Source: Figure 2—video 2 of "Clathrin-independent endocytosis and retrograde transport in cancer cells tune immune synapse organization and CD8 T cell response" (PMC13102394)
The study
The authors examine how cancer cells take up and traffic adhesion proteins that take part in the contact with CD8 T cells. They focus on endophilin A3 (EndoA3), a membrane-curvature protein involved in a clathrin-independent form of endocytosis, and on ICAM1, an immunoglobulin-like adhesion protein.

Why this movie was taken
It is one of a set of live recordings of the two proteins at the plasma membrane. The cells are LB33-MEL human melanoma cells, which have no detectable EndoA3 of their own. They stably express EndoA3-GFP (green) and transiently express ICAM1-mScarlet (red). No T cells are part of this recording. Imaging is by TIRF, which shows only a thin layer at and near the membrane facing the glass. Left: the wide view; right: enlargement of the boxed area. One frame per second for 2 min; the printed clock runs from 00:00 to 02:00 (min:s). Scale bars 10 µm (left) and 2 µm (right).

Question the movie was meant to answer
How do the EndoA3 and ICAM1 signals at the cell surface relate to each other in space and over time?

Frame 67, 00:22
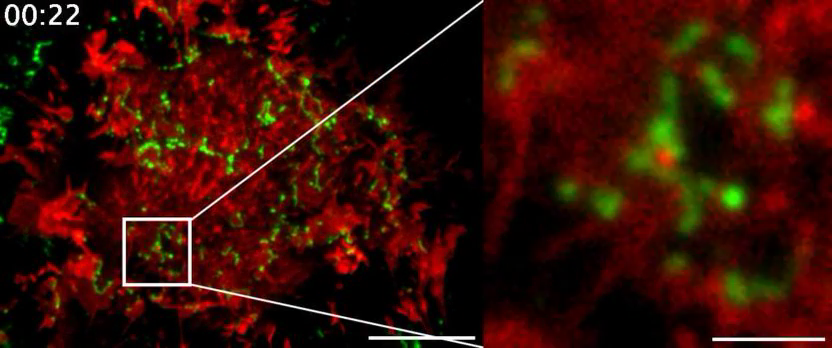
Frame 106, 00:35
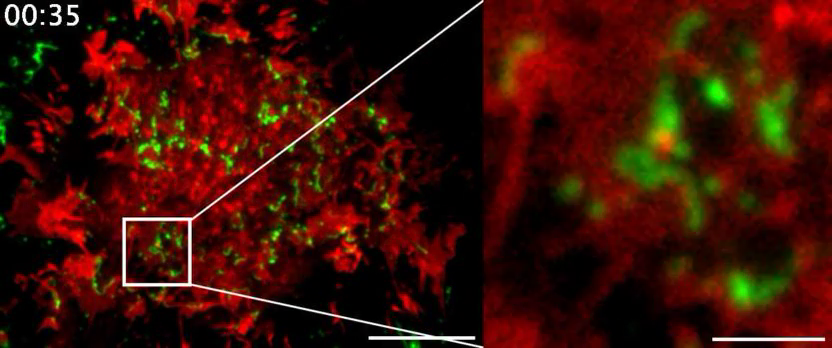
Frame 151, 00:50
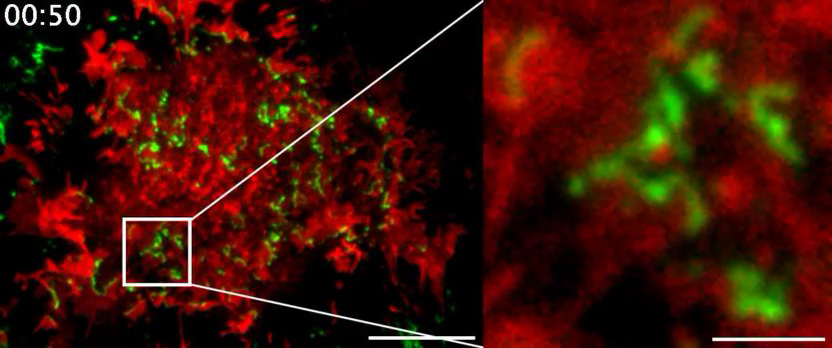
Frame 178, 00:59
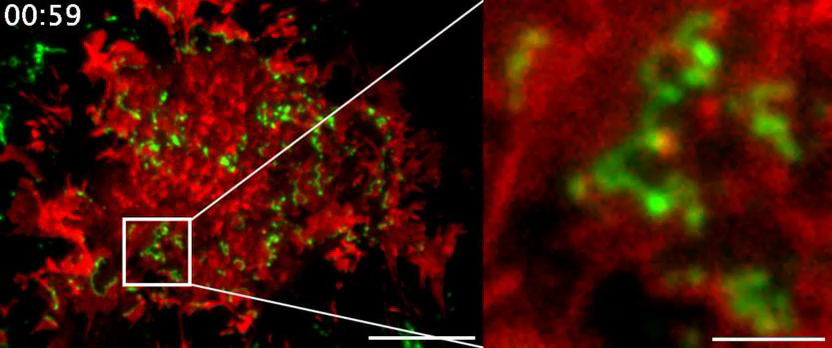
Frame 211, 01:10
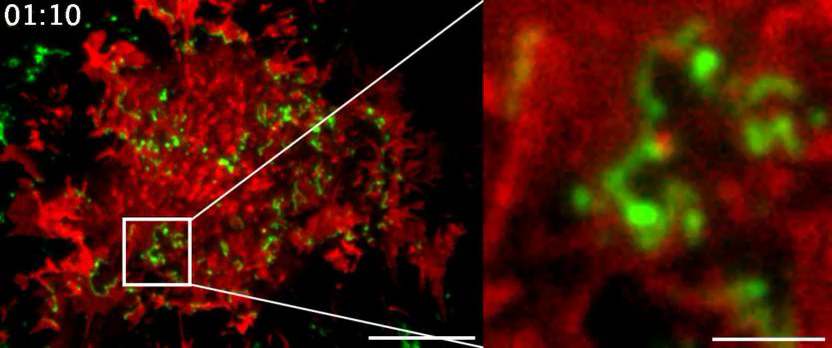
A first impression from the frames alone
An ICAM1 punctum stays with EndoA3 for over a minute, slips off, then vanishes within about a second. Seen: the punctum condenses from about 10 s, touches or overlaps EndoA3 until about 79 s, then moves off before that EndoA3 spot thins. It stays compact about half a micrometre away, is bright near 103-104 s, and is gone between 106 and 107 s. Inference: long contact, release and sudden loss fit a docked ICAM1 compartment that fuses or departs. In that case, overlap at EndoA3 sites could partly report delivery or recycling rather than uptake.

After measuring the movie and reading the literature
ICAM1 dot spreads out after leaving EndoA3
In one event in one melanoma cell, a dot of the adhesion protein ICAM1 sat against the endocytic protein EndoA3 for about a minute, separated from it, and about 25 seconds later spread within one second into a faint cloud, which looks more like release into the surface membrane than uptake into the cell.

A protein that vanishes from a TIRF image may have gone into the cell or spread in the membrane. The source paper reads ICAM1 puncta that recruit EndoA3 and disappear as endocytic events. One punctum in one cell ends differently. The decisive test, a pH-sensitive or surface-only label, is not possible here.

The observation holds. The dot condenses at about 8-14 s and overlaps EndoA3 signal in 98% of frames at 16-79 s, against 16% expected from area. Contact is lost while the EndoA3 node is still bright; the node has thinned by 84 s. The string also moves away, so 'slips off' is only part of it. From 83 to 106 s the dot never overlaps EndoA3.

The first reader suggested looking for a spreading halo, and it is there. Between 106 and 107 s the compact spot collapses, the ring 0.45-0.8 um away brightens, and the light fades over about 4-5 s. Fitted width goes from 0.18 to 0.50 um. Only 0.05% of place-time controls gain as much in the ring. The wide view shows it too, and focus holds.

Spreading speaks against departure inward, the second half of the original inference. It does not by itself prove fusion. A fusion from deeper in the evanescent field should add light, but the local gain is matched by 2.2% of controls and was exceeded at 103-104 s, when part of the brightening was field-wide. I put fusion at about 0.55. The appearance matches published receptor delivery and differs from the paper's arrowhead punctum in video 4, which drops in one second without a halo. A flattening pit (0.22) and a dispersing surface cluster (0.15) remain.

The link to EndoA3 is weaker still. EndoA3 is absent for the last 25 s, and the dim phase and jumps at 80-81 s leave some chance that a second dot replaced the first. The halo is also rare: 1 of 55 abrupt losses, and 0 of 43 in five other movies, some from the same cells.

Figure 2B shows this punctum at 40, 60 and 100 s without comment. ICAM1 delivery is already in the paper's model and Figure 4 text, and TIRF fusion of receptor vesicles is common. What is left as new is one probable ICAM1 release beside an EndoA3 site, and a caution: disappearance alone does not establish uptake, so the surrounding ring should be measured.

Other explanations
1. A pit or invagination still joined to the surface flattens and its ICAM1 diffuses away (abortive endocytosis): about 0.22. Same halo; the one-second moves fit it less well, but it is not excluded.
2. A flat plasma-membrane ICAM1 cluster disperses: about 0.15. Predicts spreading without a gain in total light; since the gain is not established, this stays open. Compactness, mobility and the amplitude dip and recovery before the end (72-87 at 91-94 s, 154 at 104 s) speak mildly against it.
3. Departure inward or scission: about 0.06. Contradicted by the halo, and EndoA3 is absent at the end.
4. Focus drift, illumination or splice: about 0.02. Drift, sharpness and wide-view brightness do not show it; small field-wide red rises exist.
On identity, separately: two successive puncta rather than one, about 0.2. The spot is dimmest at 80 s (fitted amplitude 80) and makes two of its five largest jumps at 80-81 s (0.21 and 0.26 um against a median of 0.05). If so, the spreading dot is not the one that was held at EndoA3.
On EndoA3: contact is above chance, but with 1 event a functional link cannot be told from a shared site.

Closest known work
Nearest: PMC13102394 (source, opened). Same recording; reports puncta that recruit EndoA3 and vanish with it, and ICAM1 carriers fusing at the synapse in HeLa cells. Left as new: 1 punctum that lost EndoA3 about 25 s earlier and ended in a spreading halo.

PMC7081352 (opened): EndoA3 spots persist >50 s, often 120 s, at CD166 clusters. Same long contact with cargo; read there as uptake; no release reported in the passages read.

PMC4217495 (opened): TIRF of receptor delivery, including mCherry-TfR visible before and during release. Same optical signature; other cargo, no endophilin.

PMC4571095 (opened): TfR-EGFP vesicle fusion by TIRF in HeLa, about 16 events/cell/min. Shows such fusion is common; other cargo.

PMC7062783 (opened): endophilins A1/A2 prime neurosecretory vesicle fusion via intersectin. Endophilin in exocytosis, but regulated secretion and other isoforms.

PMC12457278 (opened): review listing endophilin-A roles in exocytosis, and EndoA3 with ICAM1 under endocytosis.

Jo et al. 2010: known only from the source's Discussion, ICAM1 moved from intracellular stores to the synapse in dendritic cells; not opened. PMC5525284: abstract only, model of fusion and cargo diffusion in TIRF.

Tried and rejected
My first reading used a rise in total local signal as evidence for fusion. With local background removed it is matched by 2.2% of controls and exceeded by an earlier step at the same place, so it was dropped and the fusion probability lowered from 0.7 to 0.55.
A wide-view census was rejected because it did not recover the target.
The enlargement census flags 2 of 12 losses in the main movie (0.08 expected); the one at 26 s is a neighbouring bright spot shifting or splitting and was rejected by eye, not by a blinded rule.
Near-threshold video 4 losses at 45, 53 and 73 s were not counted.
A punctum in this enlargement at 40 s vanishes in one second without passing the halo limits.
Gaussian fits at 110 s and later fail and were not used.

